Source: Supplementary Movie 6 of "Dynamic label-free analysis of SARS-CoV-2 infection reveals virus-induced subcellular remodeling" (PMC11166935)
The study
The authors use label-free holotomographic microscopy, which maps refractive index, with machine-learning segmentation to follow organelles in living cultured cells. They compare uninfected cells, cells infected with SARS-CoV-2 (Wuhan or Omicron BA.1), and cells fusing because they express Syncytin-1.

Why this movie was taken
It is one of seven control movies of uninfected U2OS-ACE2 cells (human U2OS line expressing the ACE2 receptor). The printed "M" probably means mock. Left panel: computed masks over the refractive index image: nuclei cyan, nucleoli magenta, mitochondria red, lipid droplets green; thin white lines are cell outlines. Right panel: the same field, refractive index only (grey; brighter is presumably higher). The colours are segmentations, not fluorescent stains. Each image is a maximum projection along z (-2 to +6 µm around focus). One image every 12 min; the printed clock runs from 00h00min to 35h00min over 176 frames. Scale bars 20 µm.

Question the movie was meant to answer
How do uninfected cells and their nuclei, nucleoli, mitochondria and lipid droplets look and behave over this period, and how well do the masks follow them?

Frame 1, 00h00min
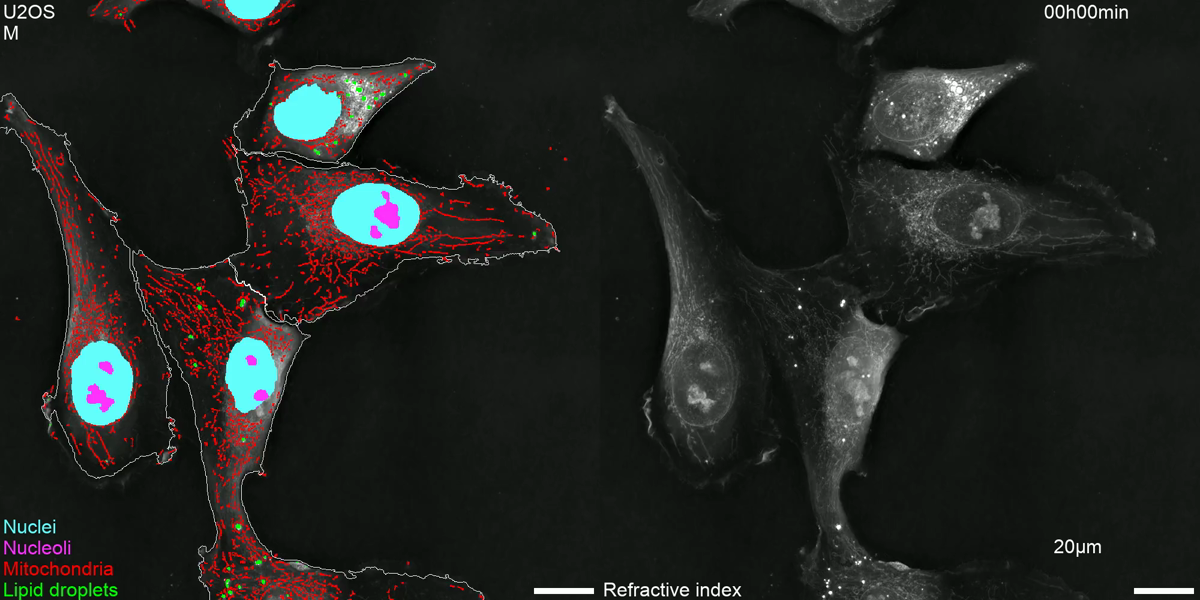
These are uninfected human osteosarcoma cells carrying the ACE2 receptor, filmed as the baseline against which virus-driven fusion and organelle change can be judged. Refractive index follows local dry mass, so lipid-rich droplets and RNA- and protein-dense nucleoli stand out without dyes. Nucleoli build ribosomes, mitochondria supply ATP and are remodelled by fusion, fission and transport along microtubules, and droplets store neutral lipid. Over 35 hours, healthy cells would be expected to migrate and probably divide.

At the start, the cells whose nuclei are in view each have one nucleus and are attached and sparse, with elongated or polygonal bodies and free space to move into. Neighbours touch but keep a boundary between them, so contact here is not evidence of fusion. Three nuclei hold compact, irregular nucleoli inside a smooth envelope, which fits interphase. Mitochondria crowd around the nuclei and run out as threads and short rods, aligned along the narrow extensions, probably on microtubules.

The small cell just below the one cut off by the upper edge is denser, packed with bright granules beside its nucleus; it may be thicker or at a different cell-cycle stage. It has no nucleolus mask, but that alone does not prove nucleoli are absent. Only some of its granules are called lipid droplets; the others could be lysosomes or missed droplets. A few mitochondrial calls in cell-free areas are probably false.

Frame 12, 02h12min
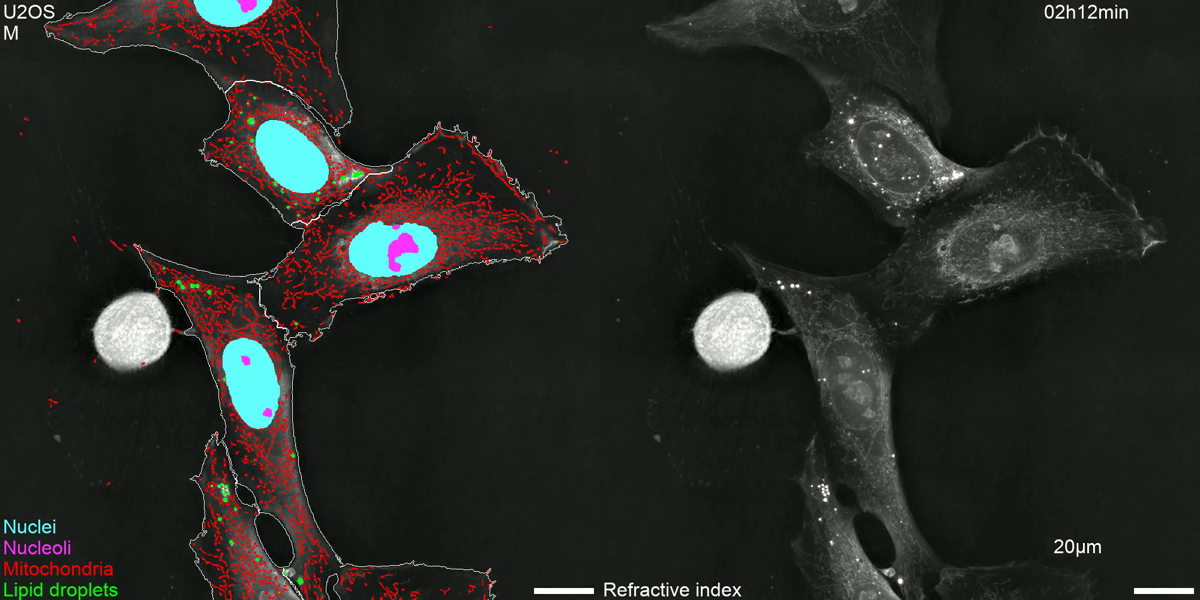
The long, spread cell beside the chain has rounded up, most likely to enter mitosis. At 01h48min it was still spread with its long tail attached; by 02h00min it had pulled the tail in, leaving fine fibres, with its nucleoli still visible; 12 minutes later it is a smooth, dense sphere about 26 µm across. In mitotic cells generally, adhesions loosen while cortical actomyosin tension and osmotic pressure round the body, making room for the spindle. The lack of obvious blebs argues against apoptosis, but chromosomes are not resolved, so daughter cells would be the proof. The sphere has no masks because its thickness and density defeat the segmentation, not because its organelles are gone. Some mitochondrial calls on the vacated ground are probably retraction fibres or background.

The small granular cell contracted, then spread and became less bright, supporting thickness as a main cause of its earlier brightness. The cell below it built a new broad lamella on its upper side, into which mitochondria extended. Neighbours still keep separate boundaries. Nucleolus masks flickered in the lower cell while its nucleoli stayed visible.

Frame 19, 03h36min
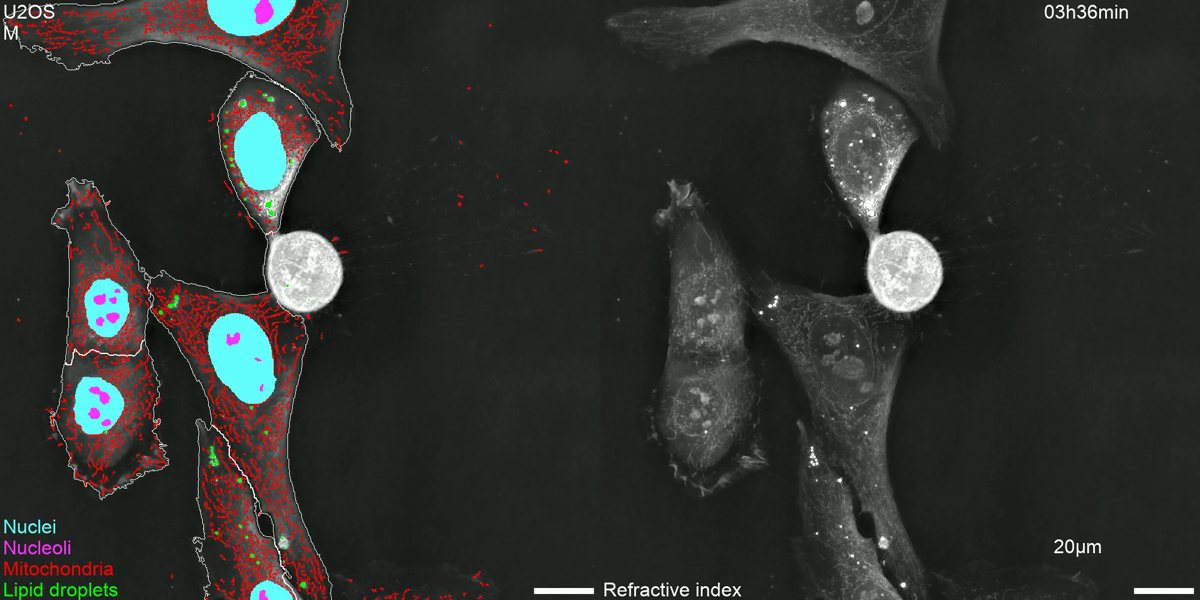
The first rounded cell was in mitosis, and its two daughters now prove it. A dense band crossed the sphere at 02h24min, probably chromosomes on the metaphase plate. By 02h36min a furrow, presumably closed by an actomyosin ring, had pinched the cell into two lobes that lay on either side of where the band had been. Twelve minutes later both were flattening and growing less bright as they thinned. By 03h12min each had one nucleus with several separate nucleoli, as expected when ribosomal RNA synthesis restarts after mitosis. The daughters still touch across a boundary; final abscission cannot be judged here.

The cell with the broad lamella has now rounded too, probably entering mitosis. It was spread at 03h12min, shrinking with its nucleolus still visible at 03h24min, and spherical at 03h36min, leaving thin retraction fibres. The granular neighbour has become a teardrop tapering toward it, so the two probably still adhere. Mask loss again marks rounding, while the daughters regained masks as they spread.

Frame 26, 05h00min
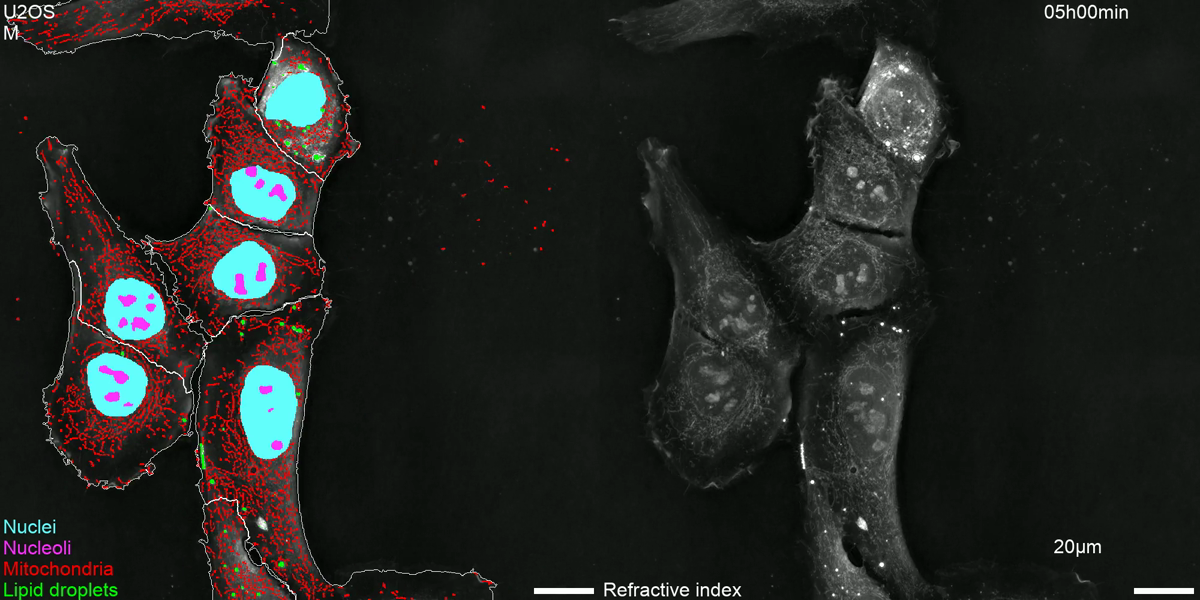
The second rounded cell has also completed mitosis. It was still a sphere at 03h48min and had split into two dense lobes by 04h00min, about 24 minutes after it was first seen fully round, much like the first division. The lobes separated along the line joining its two neighbours; in other cultured cells, remaining adhesions can orient the spindle, so these contacts may have set the axis. By 04h24min each spreading daughter had one nucleus with several nucleoli, and by 05h00min mitochondria filled their flattened bodies. These adjacent, similar nuclei thus come from division, not fusion; outlines failed briefly during respreading, then separated the cells again.

The group rearranged as the daughters spread. The large-nucleus cell below withdrew its droplet-bearing upper corner, the uppermost cell retreated, and the granular cell shifted toward the vacated space, contracting sharply at 04h48min before partly relaxing. That cell has not divided. The upper daughter of the first division drew out a long process with mitochondria aligned along it, probably on microtubules.

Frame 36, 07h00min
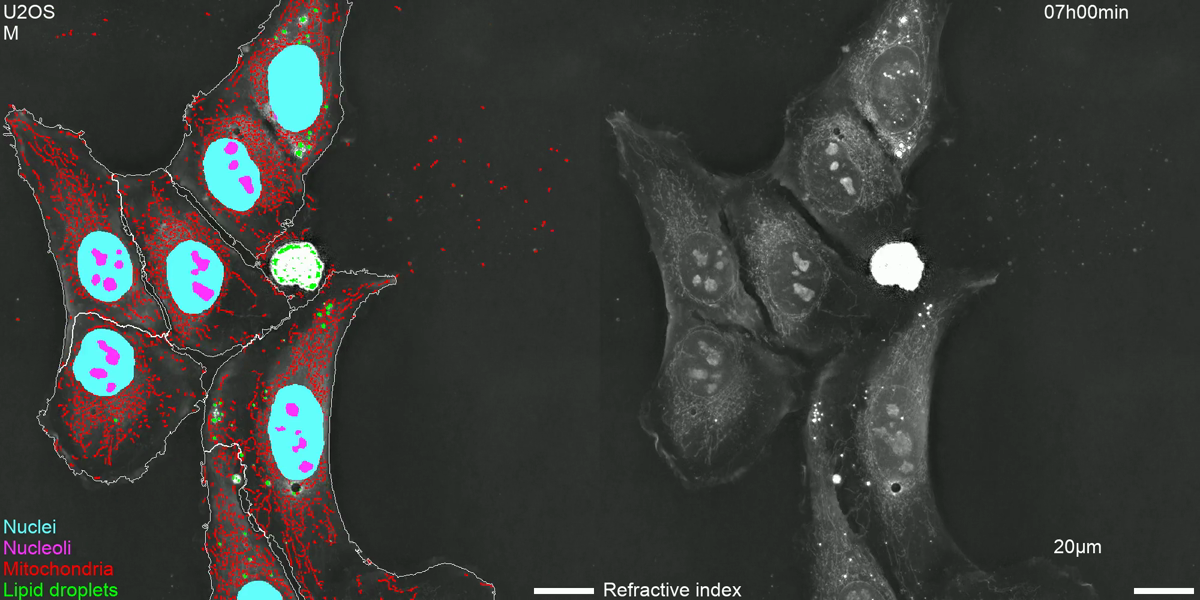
The cells are in interphase and migrating; none of the seven with a nucleus in view divides or fuses. The granular cell spreads upward as the cell above it withdraws, and its nucleus elongates as its body thins and dims. A slit that already cut into the boundary between the second-division daughters at 05h00min lengthens while they slide askew, and a full gap separates them by 06h48min; the lower one has shifted toward the first-division pair. The large-nucleus cell extends a narrow protrusion into open space, with mitochondria and droplets near its base, probably actin-driven.

That cell also enlarges a round, low-index vacuole beside its nucleus, about 2 µm wide at 06h24min and nearly 3 µm by 07h00min. It is probably fluid-filled, perhaps a macropinosome or swollen endosome; a smaller one lies in the upper second-division daughter from about 05h12min.

At 05h48min alone, a dense, tapered body shows at the upper edge where the withdrawing cell had been; that cell may be rounding for mitosis just out of view. The sphere at 07h00min, 16–18 µm across, was absent at 06h48min. It is denser than either mitotic sphere, and every cell with its nucleus in view is accounted for, so it is probably a dead or detached cell that drifted in. Its droplet mask is false.

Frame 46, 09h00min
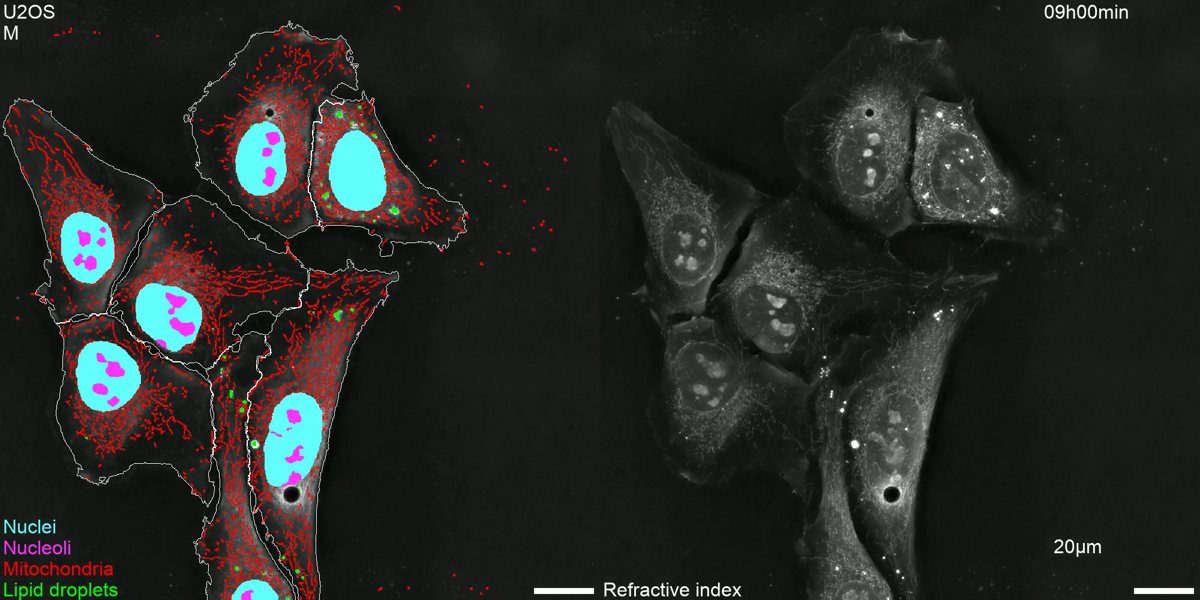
The cells remain in interphase and keep migrating, reorganising their contacts without dividing or fusing. The upper second-division daughter fans a broad lamella into free space, with mitochondria spreading into it, while the granular cell pulls in its upper extension, slides down past this neighbour and points a new protrusion outward. Its compact body brightens again by 09h00min, probably because it is thicker. The lower daughter extends toward the large-nucleus cell's tip, with long parallel mitochondria probably following microtubules. Their border is hard to place there, but this alone is not evidence of fusion.

The large-nucleus cell has withdrawn its lower sheet, and its vacuole has grown from about 3 to 5 µm, now pressing against the nucleus. Such steady swelling suggests fluid uptake or vesicle fusion. The upper daughter's vacuole also becomes clearer.

The dense sphere had moved onto the lower first-division daughter by 07h24min and was gone by 08h36min, supporting a loose dead or detached cell. The daughter beneath stayed spread; its shrunken nucleus mask was masking by the sphere.

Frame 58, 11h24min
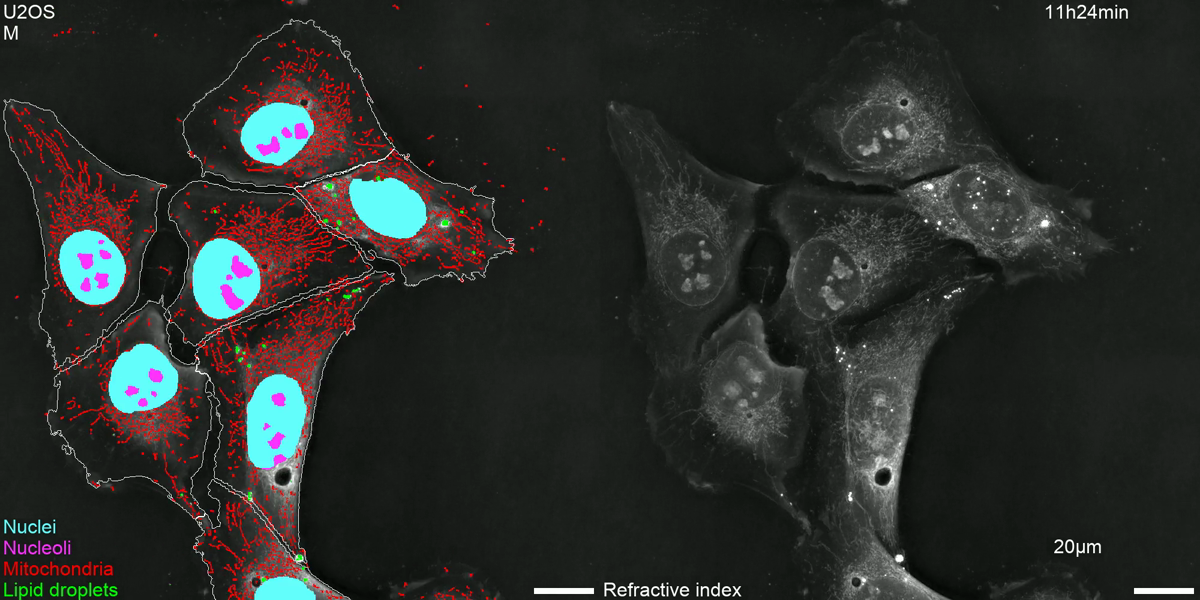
The cells are still migrating in interphase, and they swap contacts without dividing or fusing. The lower second-division daughter moves away from the first-division pair, its nucleus travelling about 20 µm, and the slits behind it widen into gaps as those contacts probably peel apart. Its border with the large-nucleus cell, ambiguous at 09h00min, becomes a clear straight seam by 11h00min, weakening any reading of fusion. The bottom cell withdraws its upward process, fastest between 10h12min and 11h00min, while the large-nucleus cell spreads over that ground.

The granular cell slides down and outward, wedging between both second-division daughters and fanning out a leading edge that mitochondria enter. The upper daughter's nucleus turns roughly a quarter turn: its nucleolar row swings from upright to nearly level, and the nearby vacuole shifts the same way. In other cells, dynein and actin flow drive such rotation.

The large-nucleus cell's vacuole has stopped clearly growing. The lower first-division daughter contracts and brightens near the gap but remains attached, so it is not yet mitotic rounding.

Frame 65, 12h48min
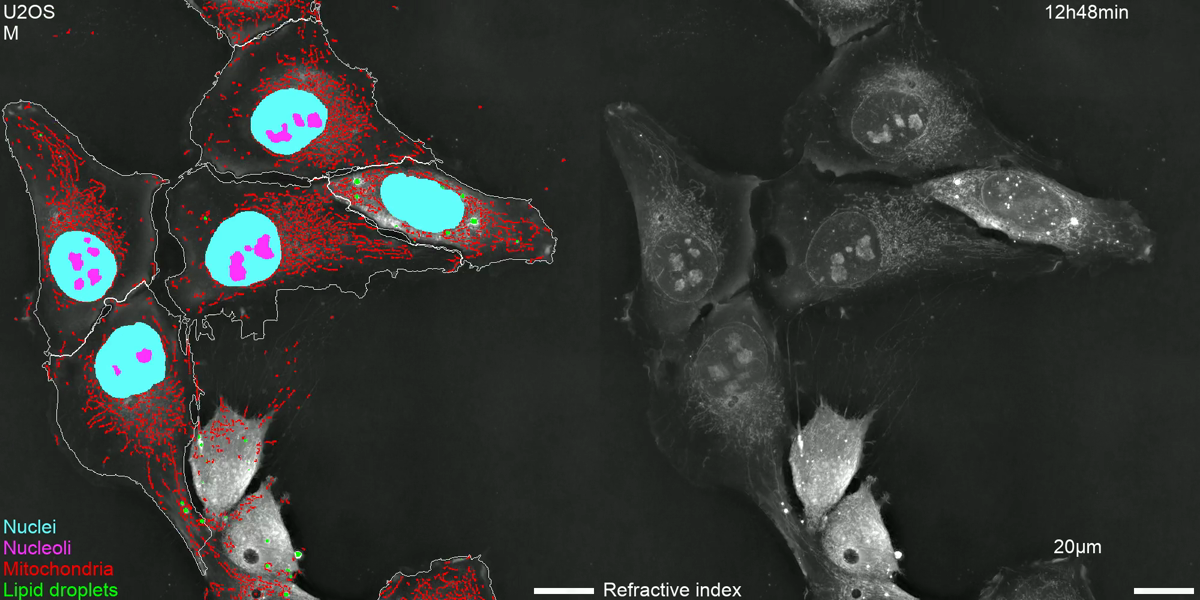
The large-nucleus cell with the vacuole has divided, the third division in this field. It was still spread at 12h00min with a nucleus and nucleoli; by 12h24min it had drawn in and become a dense lemon shape crossed by a bright band, probably chromosomes on the metaphase plate. Twelve minutes later two spheres lay along its former long axis, each with a dense mass, probably segregated chromosomes. By 12h48min both were flattening and growing pointed edges.

The vacuole lay to one side of the plate and passed whole to the lower daughter, so mitosis neither dispersed it nor shared it out. The mother stayed tethered to the cell above by a thin strand and left fine retraction fibres, whose mitochondrial calls are probably false. Mitochondrial masks returned before nuclear ones.

The lower first-division daughter relaxed and elongated, so its earlier contraction was not mitotic entry. The granular cell narrowed and brightened, while the cell beneath it stretched outward along its edge.

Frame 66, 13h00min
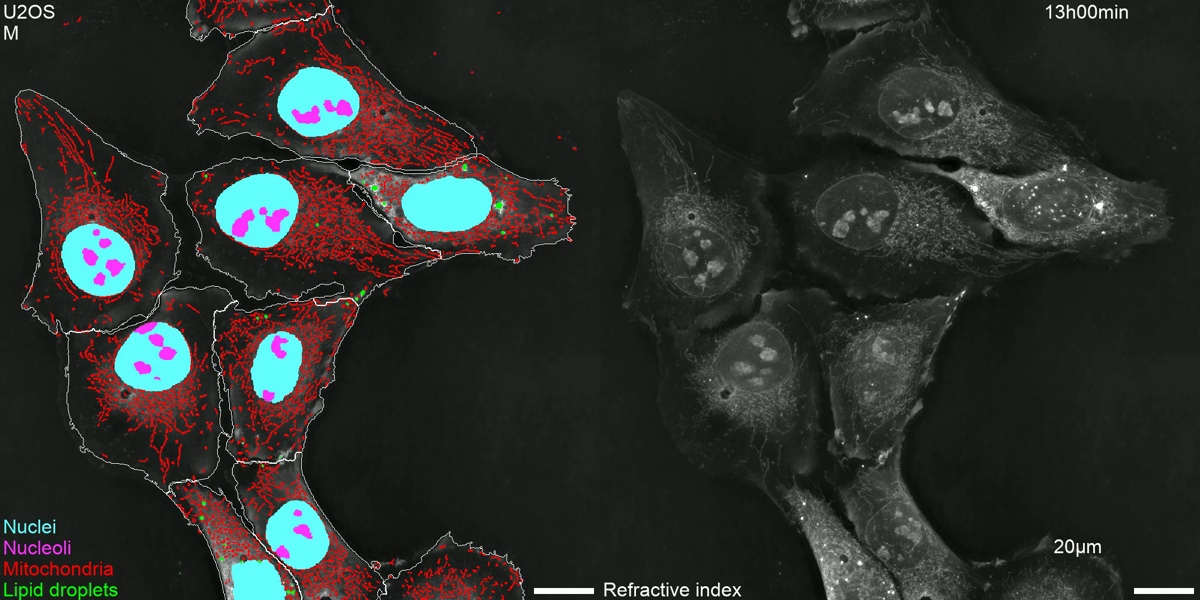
The third division's daughters have respread as flat interphase cells. Where the mother had left retraction fibres, a probable daughter now has one small nucleus with nucleoli, mitochondria throughout its body and seams against its neighbours. In other cells, daughters reattach along such fibres. The flat cell below it is probably its sister; a dark rim at the field's edge beneath its nucleus may be the large vacuole it inherited. The denser granular cell alongside is most likely the neighbour that has lain along the bottom edge since the start: it carries a similar small round vacuole and scattered droplets, and more of it is now in view.

The clock advances only 12 minutes, yet the nuclei jump together by about 8 µm, far beyond the usual shared shift, and daughters that were dense a moment ago are flat. Other uninfected fields of this study break at the same clock time, so the recording was very probably interrupted and the stage moved. Migration or spreading rates should not be read here.

The lower first-division daughter has lost its long tail, become polygonal and shows a small vacuole near its nucleus. Its extra nucleolus calls mostly recover bodies already visible; the one at the nuclear edge is doubtful. Nothing indicates fusion.

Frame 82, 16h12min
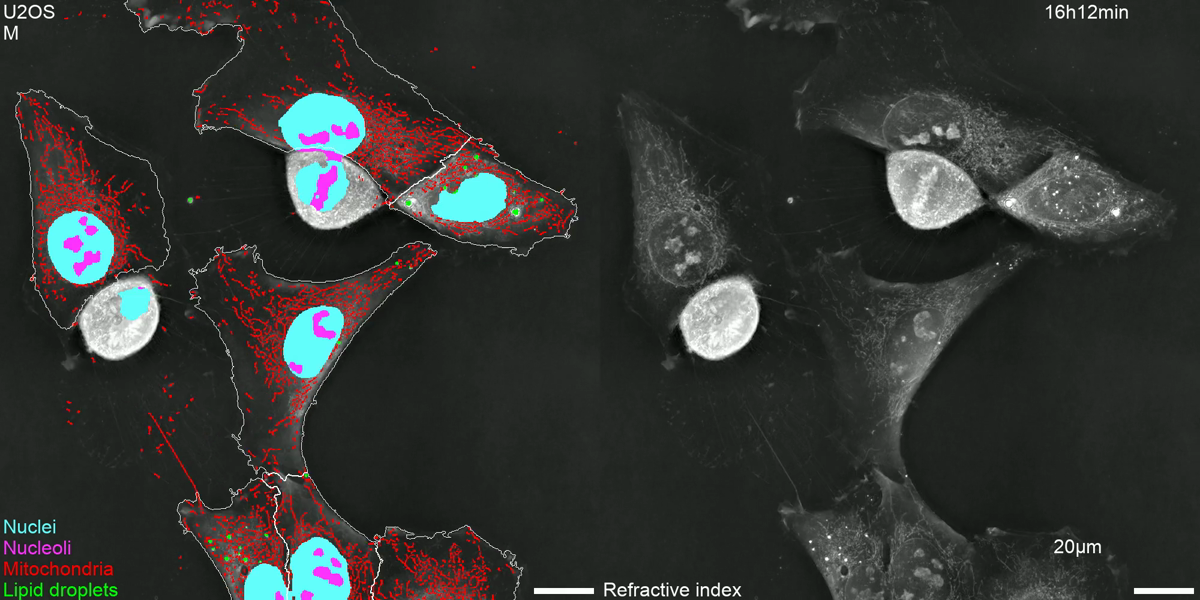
Two cells have entered mitosis almost together. The lower first-division and lower second-division daughters were both still spread, with nuclei and nucleoli, at 15h36min. The second-division cell had drawn in to a dense body by 16h00min, while the first-division cell was still flat and rounded only in the last 12 minutes; by 16h12min both are dense. The second-division cell shows a bright band, probably metaphase chromosomes, and stays tethered to the granular cell. The "nucleolus" mask along the band is therefore probably chromatin, and both cells' nuclear masks are unreliable. The first-division cell has pulled in toward the neighbour above, leaving probable retraction fibres, one miscalled as mitochondria.

If identities held across 13h00min, these cells re-entered mitosis about 12–14 clock hours after birth. That would fit unrecorded time at 13h00min but also a fast cycle, so cycle length should not be read here.

The probable third-division daughter spread steadily, fanning a lamella that mitochondria entered, and took over vacated ground. A large vacuole, visible from 13h36min to about 15h24min beside the flat cell's nucleus, shows that this cell is probably the sister that inherited it. The lower granular cell contracted, then respread. No fusion is visible.

